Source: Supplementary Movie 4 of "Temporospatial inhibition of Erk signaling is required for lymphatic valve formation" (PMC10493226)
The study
The authors image lymphatic vessels and their valves in living zebrafish, and use mutants and drugs to ask how Erk signalling relates to valve development.

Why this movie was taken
It is part of the basic description of the tail, before any mutant or drug is used. It has consecutive parts. The first is a greyscale transmitted-light recording of the tail and its fin rays; the caudal heart, a structure under the tail notochord, is outlined in yellow and marked by an arrow. Fish age and frame interval are not stated for this part. Next come a 3D fluorescence view and a recording of individual cells in Tg(lyve1b:TopazYFP;epb41b:mCherry) fish; the 3D view is at 15 dpf. Green (lyve1b) labels lymphatic and venous vessels; magenta (epb41b) labels red blood cells. The last part carries a clock, reading 0:01:31 at the end (probably h:mm:ss). Scale bars 50 µm in the first and last parts.

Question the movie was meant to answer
Where are blood cells found in the tail, and how do they move relative to the caudal heart and the labelled vessels?

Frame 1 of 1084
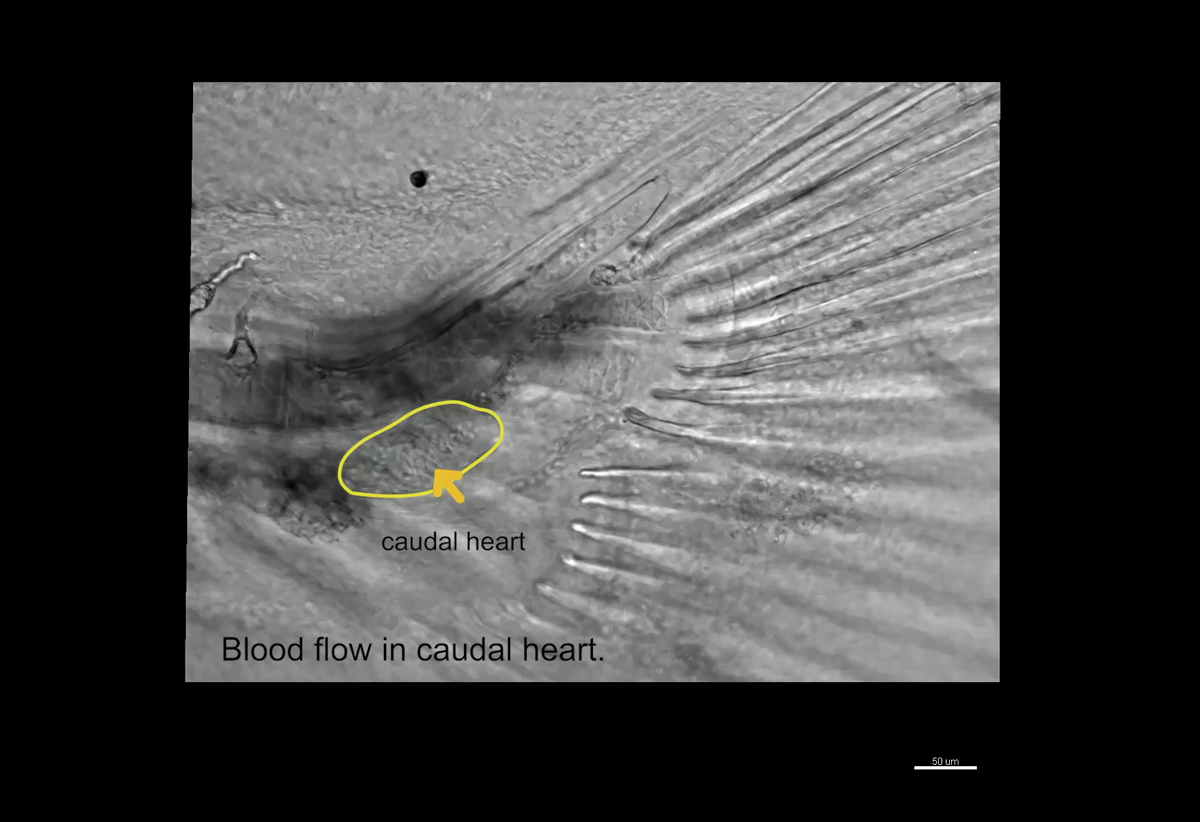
The system is the tail of a larval zebrafish, where vessels draining the fin meet the trunk circulation beneath the notochord. The notochord tip already bends upward and fin rays fan out behind the skeletal supports at the fin base, so this is a post-flexion larva whose fin is being built and needs its own supply and drainage. In fish generally, the main heart drives arterial blood tailward, and by the time blood returns through tail veins its pressure is low. Caudal hearts described in other fishes are accessory pumps that help push this fluid back, with valves limiting backflow; whether this one works on blood, lymph or both is what the movie bears on. Later parts add lyve1b to mark lymphatic and venous walls and epb41b to mark red cells.

Here the outlined caudal heart lies just below the notochord and holds a grainy texture of many small rounded bodies, probably blood cells packed in its lumen. Without a label, their identity rests on size and shape. Grainy clusters also lie between the lower rays and near the caudal heart; these could be pooled blood cells or pigment cells, and movement should help separate the two. One frame cannot show beating or flow.

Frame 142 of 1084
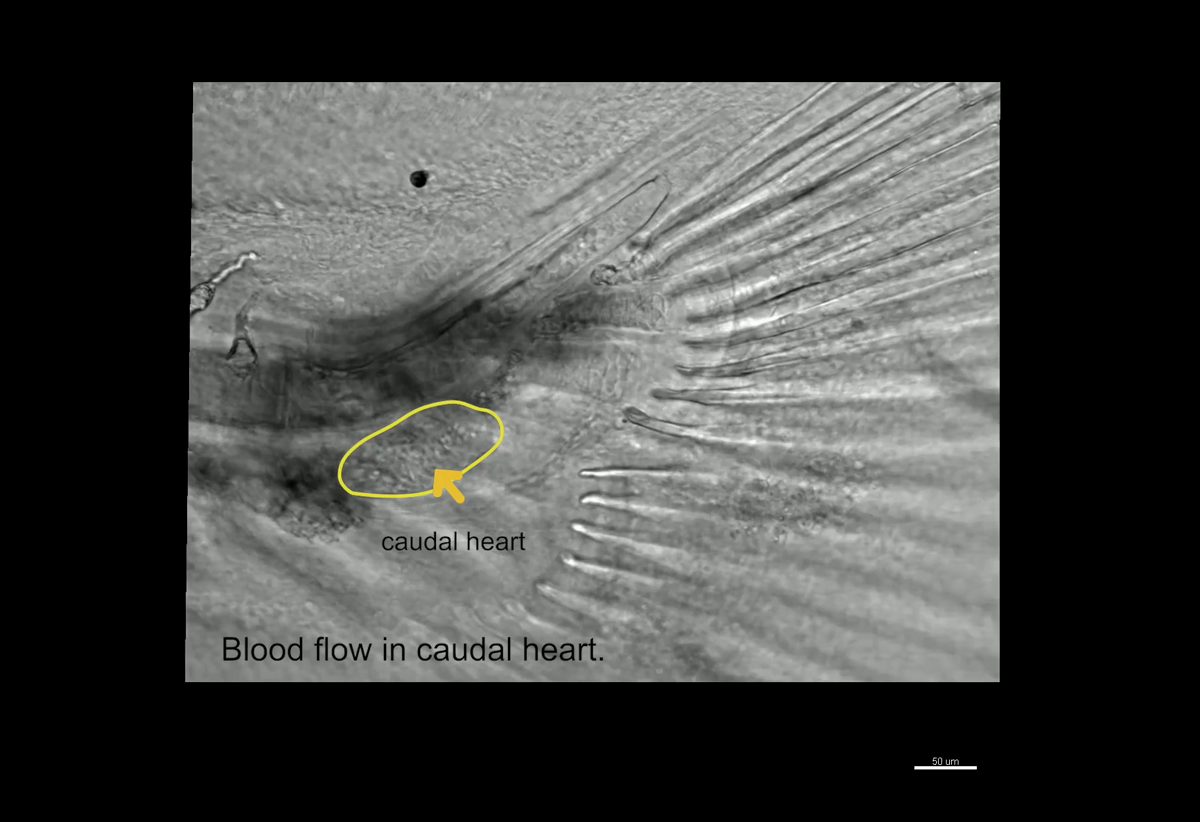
Probable blood cells drain from the fin base into the caudal heart and along it toward the trunk. Small rounded bodies can be followed over successive images as they move down a curved vessel along the upper ray bases, through a neck and into the chamber's fin end, while bodies at the opposite end shift trunkward. The net advance is roughly 10-25 µm in most of this path and much less in mid-chamber. The notochord and rays hold still, so whole-tail movement cannot explain it, and suspended cells carried by fluid is the best reading.

The flow is stop-and-go: about three forward bouts are separated by near-pauses, and it falls to rest, with a slight backward shift, by the end. A slow pump, intermittent pressure from behind or nearby muscle could each give this, and without a known frame interval the rhythm has no rate. No chamber wall displacement can be made out, so pumping remains unshown.

The thin strand running from the lower ray bases under the chamber changes too much between images for its cells to be followed, so it is probably a faster blood vessel rather than part of the slow path. The clusters between the lower rays and beside the caudal heart keep their pattern, which favours pigment cells.

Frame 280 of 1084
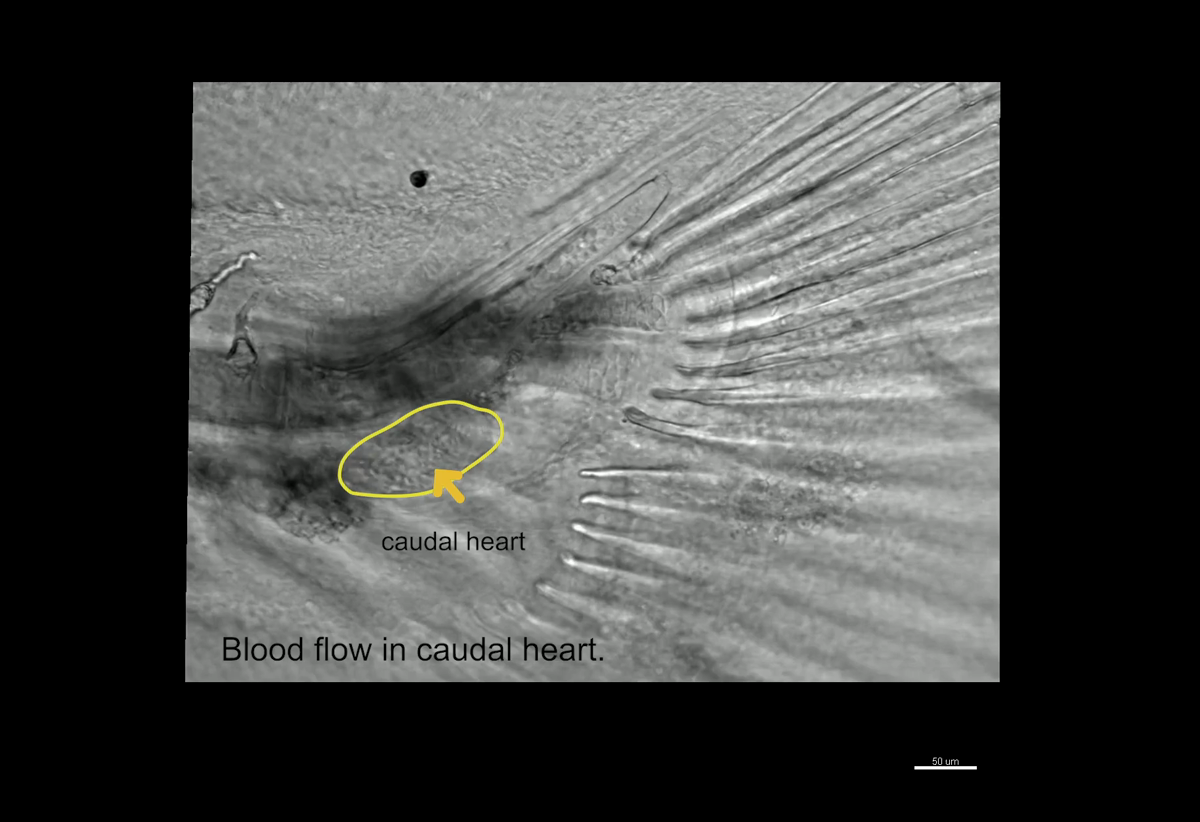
The caudal heart goes on receiving cells from the fin side and passing them trunkward, still in bouts. The interval opens with a brief reversal of about 2 µm that runs through the hub, neck and chamber together. Forward movement then resumes, nearly stops, and returns as a longer bout with the fastest step late in the interval. Net advance is again toward the trunk, roughly 10-20 µm in the feeding vessel, neck and the chamber's trunk end, and only a few µm in mid-chamber. A reversal so small and short fits a path with limited backflow, which valves or sustained pressure from the fin side could each provide; no leaflet can be seen here.

The chamber stays filled throughout, so inflow at the fin end is probably matched by outflow at the trunk end. Dark pigment lies beyond that end, and no cell is seen leaving into a vein. The wall shows no displacement, so what drives the bouts is unresolved: the chamber's own contraction too small to see, pressure pulses from the blood side or nearby muscle.

The strand under the chamber keeps changing too fast to follow, and the clusters between the rays stay fixed, again favouring blood flow in the first and pigment cells in the second.

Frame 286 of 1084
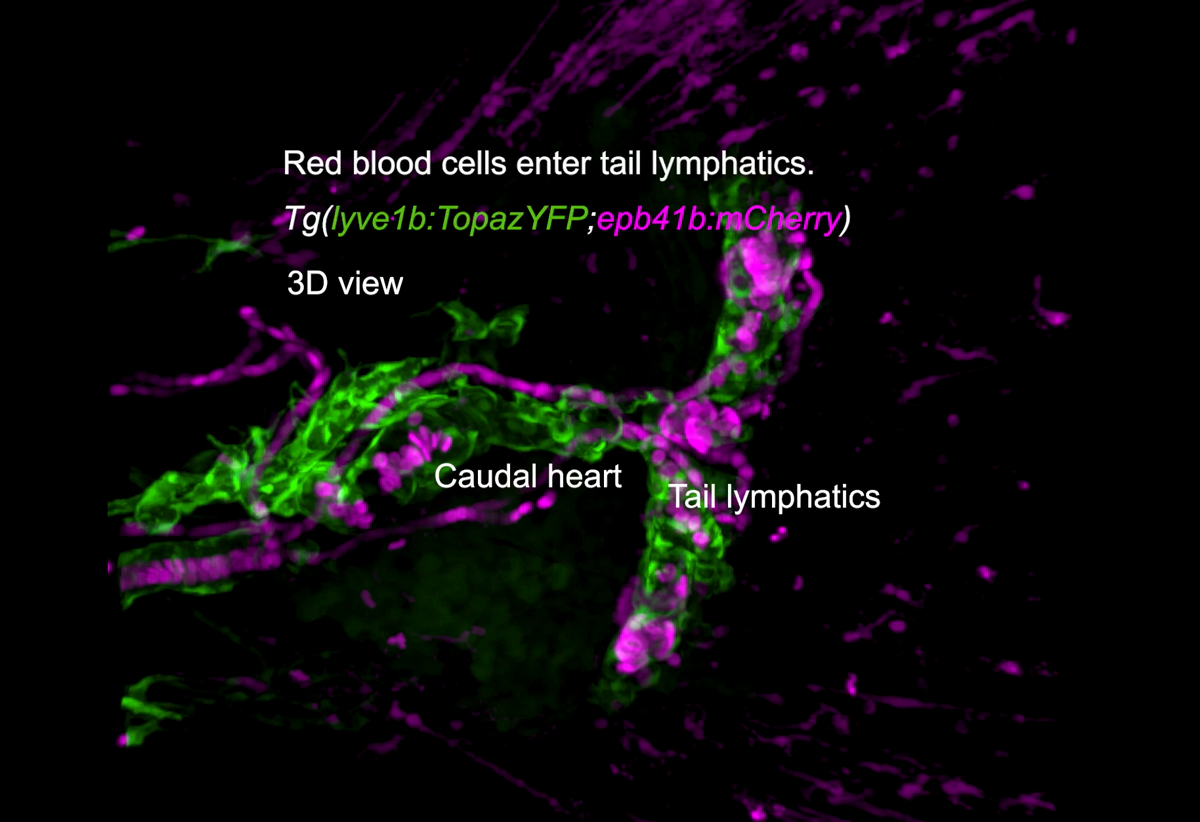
The movie now moves to a 3D view at 15 dpf, so the difference from the last frame is a new recording, not a change in the tail. Red cells lie along two kinds of vessel. Thin chains of epb41b-positive cells without a lyve1b wall are probably arteries and small blood vessels; one runs over the caudal heart and another passes beneath it toward the trunk vessel. Bulkier groups overlap the lyve1b-positive tail lymphatics, which run up and down near the fin base and meet the caudal heart through a narrower neck. The densest groups sit at that junction and toward both ends of the lymphatics, with fewer inside the neck. Two smaller groups, of rounded cells and discs seen edge-on, lie against the lower, trunk-facing part of the caudal heart, one of them cupped by lyve1b-positive wall and probably in its lumen.

Red cells in the lymphatics and chamber imply a connection with blood vessels or leakage into them, but a still view cannot show entry, and overlap in depth could mimic it. lyve1b also marks veins, so the lymphatic identity rests on the authors' label. Distinct cell outlines in these groups suggest slow or pooled cells; the striped column in the lyve1b-walled trunk vessel, probably the caudal vein, is probably faster flow caught during scanning.

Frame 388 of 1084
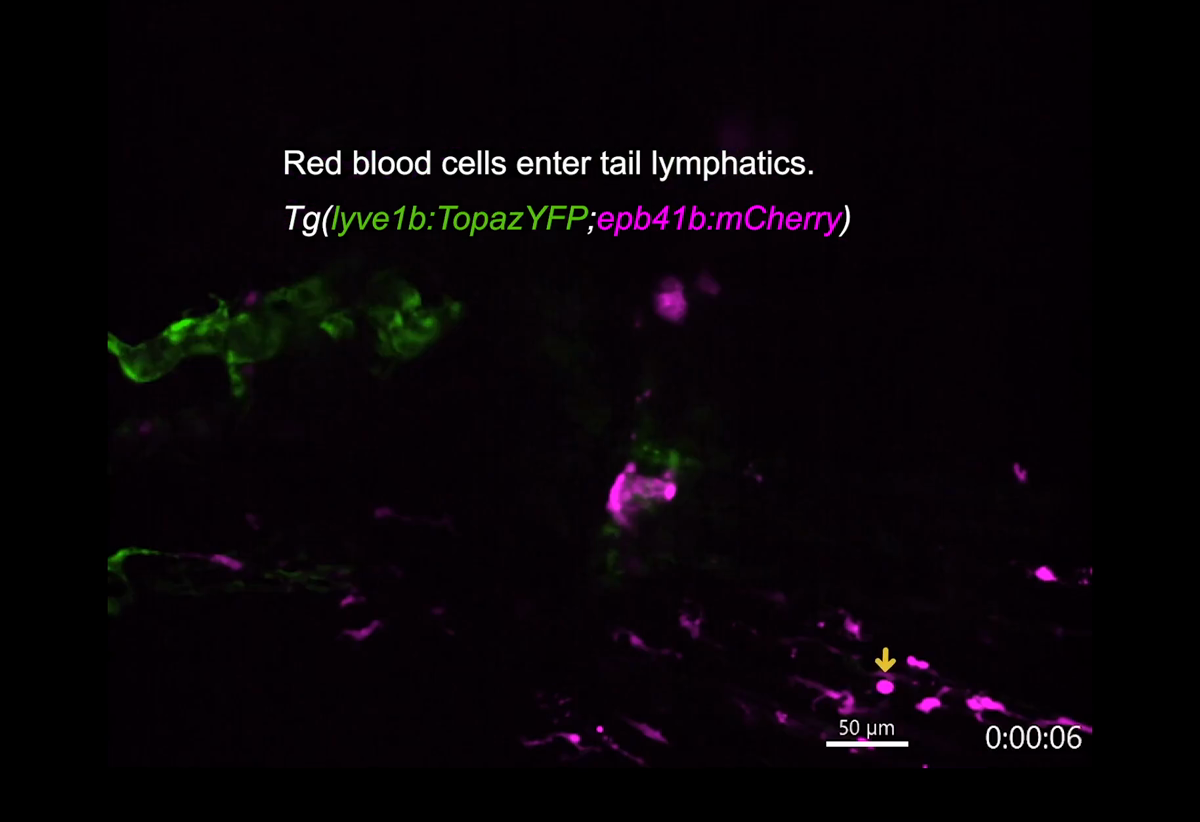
A live recording now follows single red cells, six seconds in on its clock, so the sparser scene reflects a new and probably thinner optical section, not loss of vessels or blood. The arrowed epb41b-positive cell is compact and round, roughly 12 µm across, and lies between the lower fin rays about 170 µm from the lymphatic at the fin base. No lyve1b-positive wall surrounds it, so it may be loose in the tissue or inside an unlabelled blood capillary, and its path should help separate these.

Many nearby epb41b-positive bodies are stretched or branched. Some may be red cells squeezed into narrow spaces; others could be phagocytes holding red-cell debris, or autofluorescent pigment cells.

A dense epb41b-positive group sits against faint lyve1b signal where the lower tail lymphatic should run, supporting red cells pooling there. Entry, which the caption asserts, is not yet shown.

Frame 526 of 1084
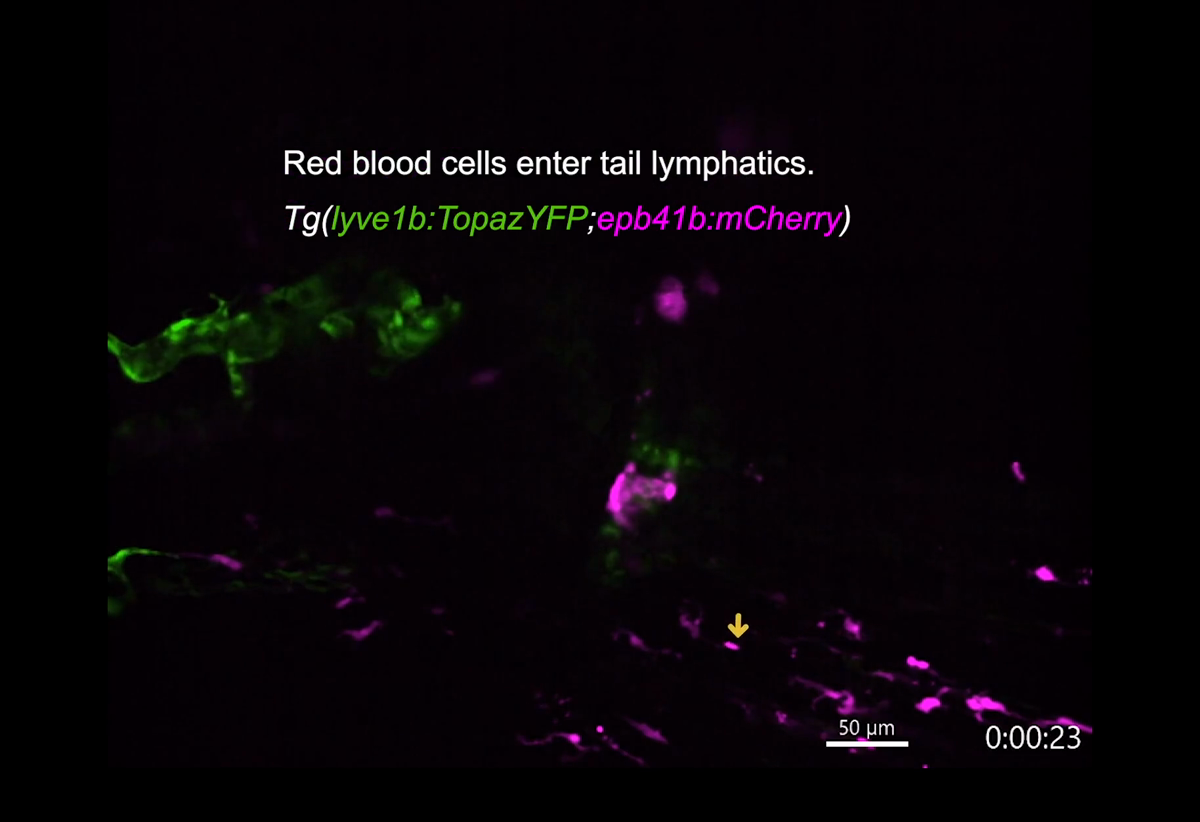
The arrowed red cell is being carried through the fin tissue toward the tail lymphatic at the fin base. It travels nearly 100 µm in 17 seconds, about 6 µm/s, without a visible stop or reversal. That is far faster than blood cells usually crawl and much slower than typical blood flow, so slow fluid probably carries it passively. The smooth path, parallel to the fin rays, suggests a channel or tissue cleft, but no lyve1b-positive wall surrounds it, so loose tissue and an unlabelled capillary both remain possible.

The cell goes from round to a thin rod aligned with its path. Fish red cells are flattened discs, so it probably turned edge-on, though squeezing through a narrow gap could look similar.

The stretched and branched neighbours stay put, favouring resident phagocytes, pigment cells or trapped red cells over flowing blood. The dense epb41b-positive group barely changes, and the tracked cell is still about 100 µm from it, so entry remains unshown.

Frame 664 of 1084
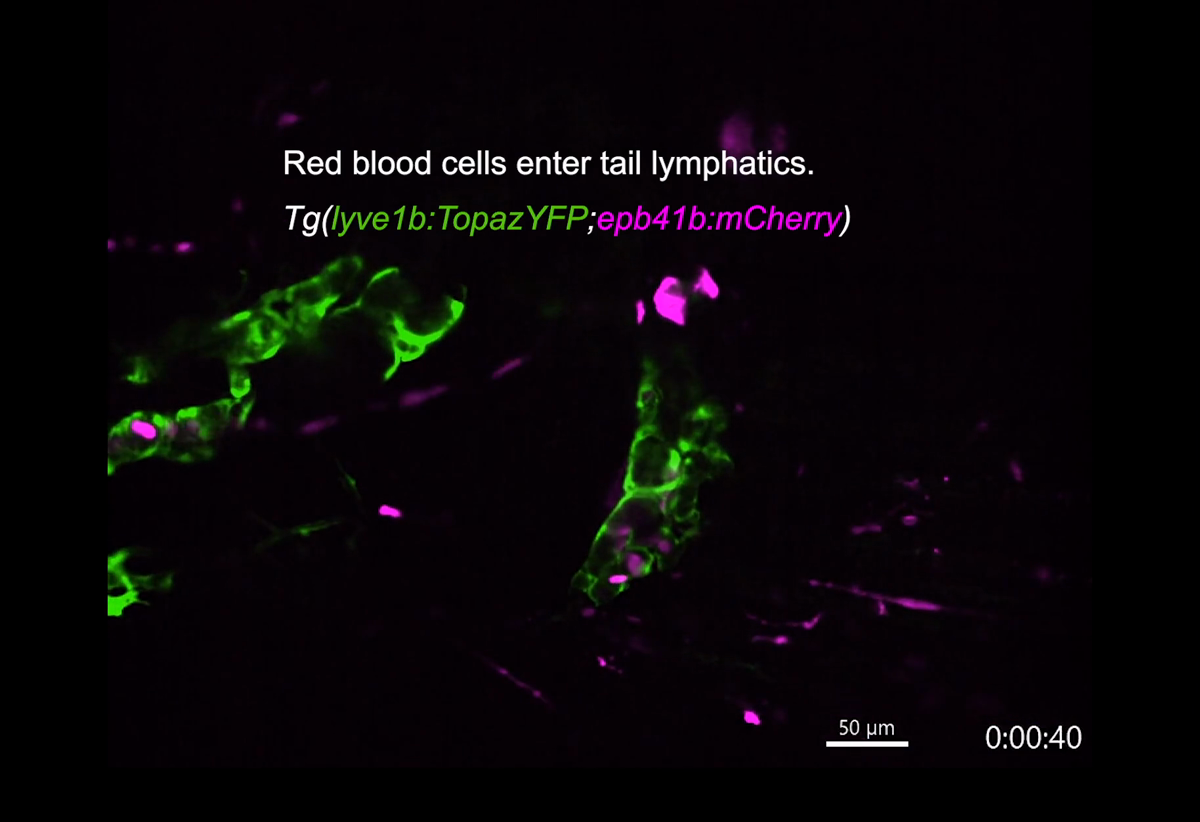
The arrowed red cell passes from the fin tissue into the tail lymphatic, giving the first direct support for entry. It approaches at about 5-6 µm/s, almost stalls at about 1 µm/s from 0:31 to 0:33 while still some 30 µm short of the vessel, then turns toward it. It fades out of the section as it nears the lower margin (about 0:35-0:37), reappears lying crosswise there, crosses at about 7 µm/s and ends within the lyve1b-positive outline beside other red cells. Speeding up at the margin would fit fluid drawn through a narrow opening; the stall outside it fits inflow that comes and goes. Refocusing during the approach, rather than growth, brings the lymphatic wall into view. The brief fading means part of the path runs at another depth, but cell and wall are sharp together at the crossing itself, which makes overlap less likely, though no gap is resolved.

Inside, lyve1b-positive partitions separate a lower compartment holding red cells from an emptier one above; these could be valve leaflets or folds. The packed red cells at the upper end stay put, so pooling persists there.

Closer to the trunk, stretched red cells keep changing position in single file along an unlabelled channel, probably a blood capillary, that meets another lyve1b-positive vessel, possibly a vein. Their direction is unclear.

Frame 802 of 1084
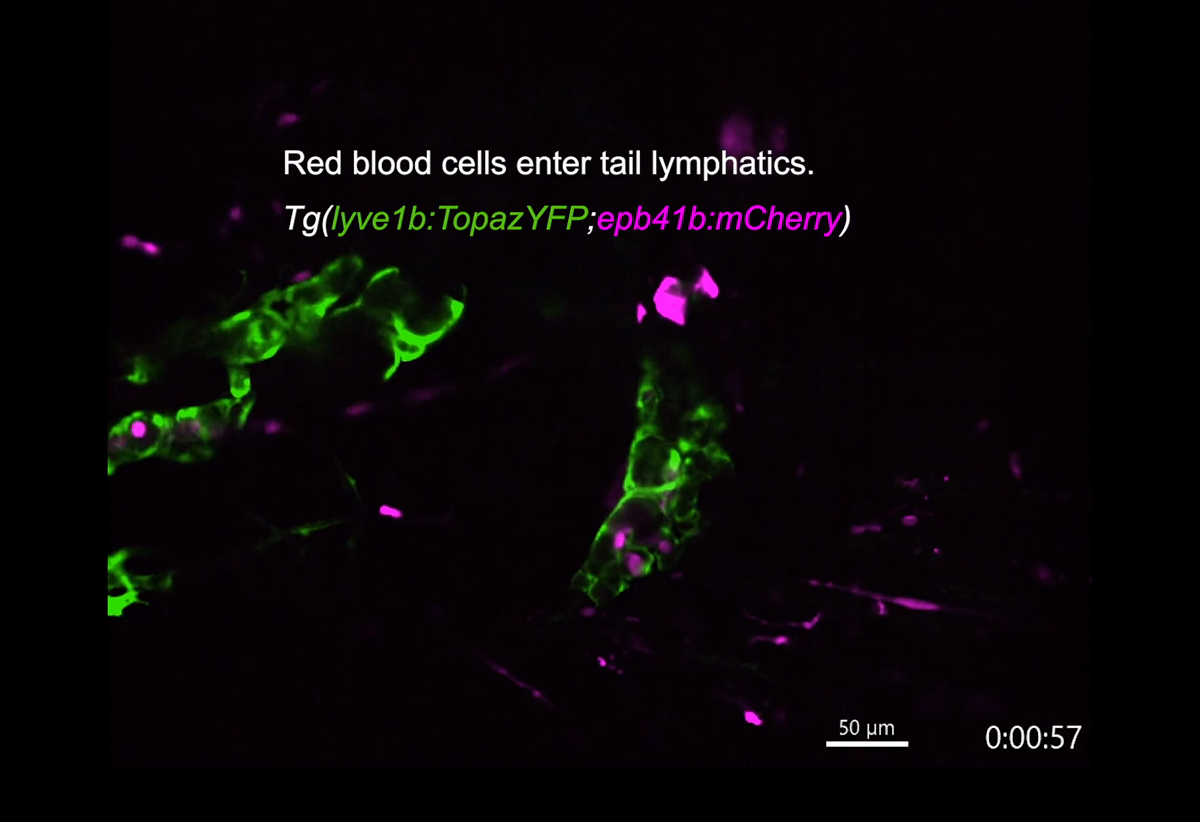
Once inside the tail lymphatic, the red cell slows and drifts through the lower compartment toward the partition, away from its entry site. It covers about 25 µm in 17 seconds, roughly 1.5 µm/s against 5-6 µm/s in the fin tissue, and rotates from crosswise to upright. The same inflow spread across a wider lumen would probably slow it this way. It never visibly backs up, which fits net inward drainage, but it has not crossed the partition, so whether that acts as a valve is untested. Its fainter neighbours and the packed group at the upper end barely move, so the lymphatic carries some cells while others stay pooled.

Nearer the trunk, traffic is much faster: stretched red cells in the unlabelled channel and rounder ones inside the adjoining lyve1b-positive vessel rearrange every few seconds. This strengthens the vein reading, though cells cannot be matched well enough to give direction. No new cell is seen entering the tail lymphatic.

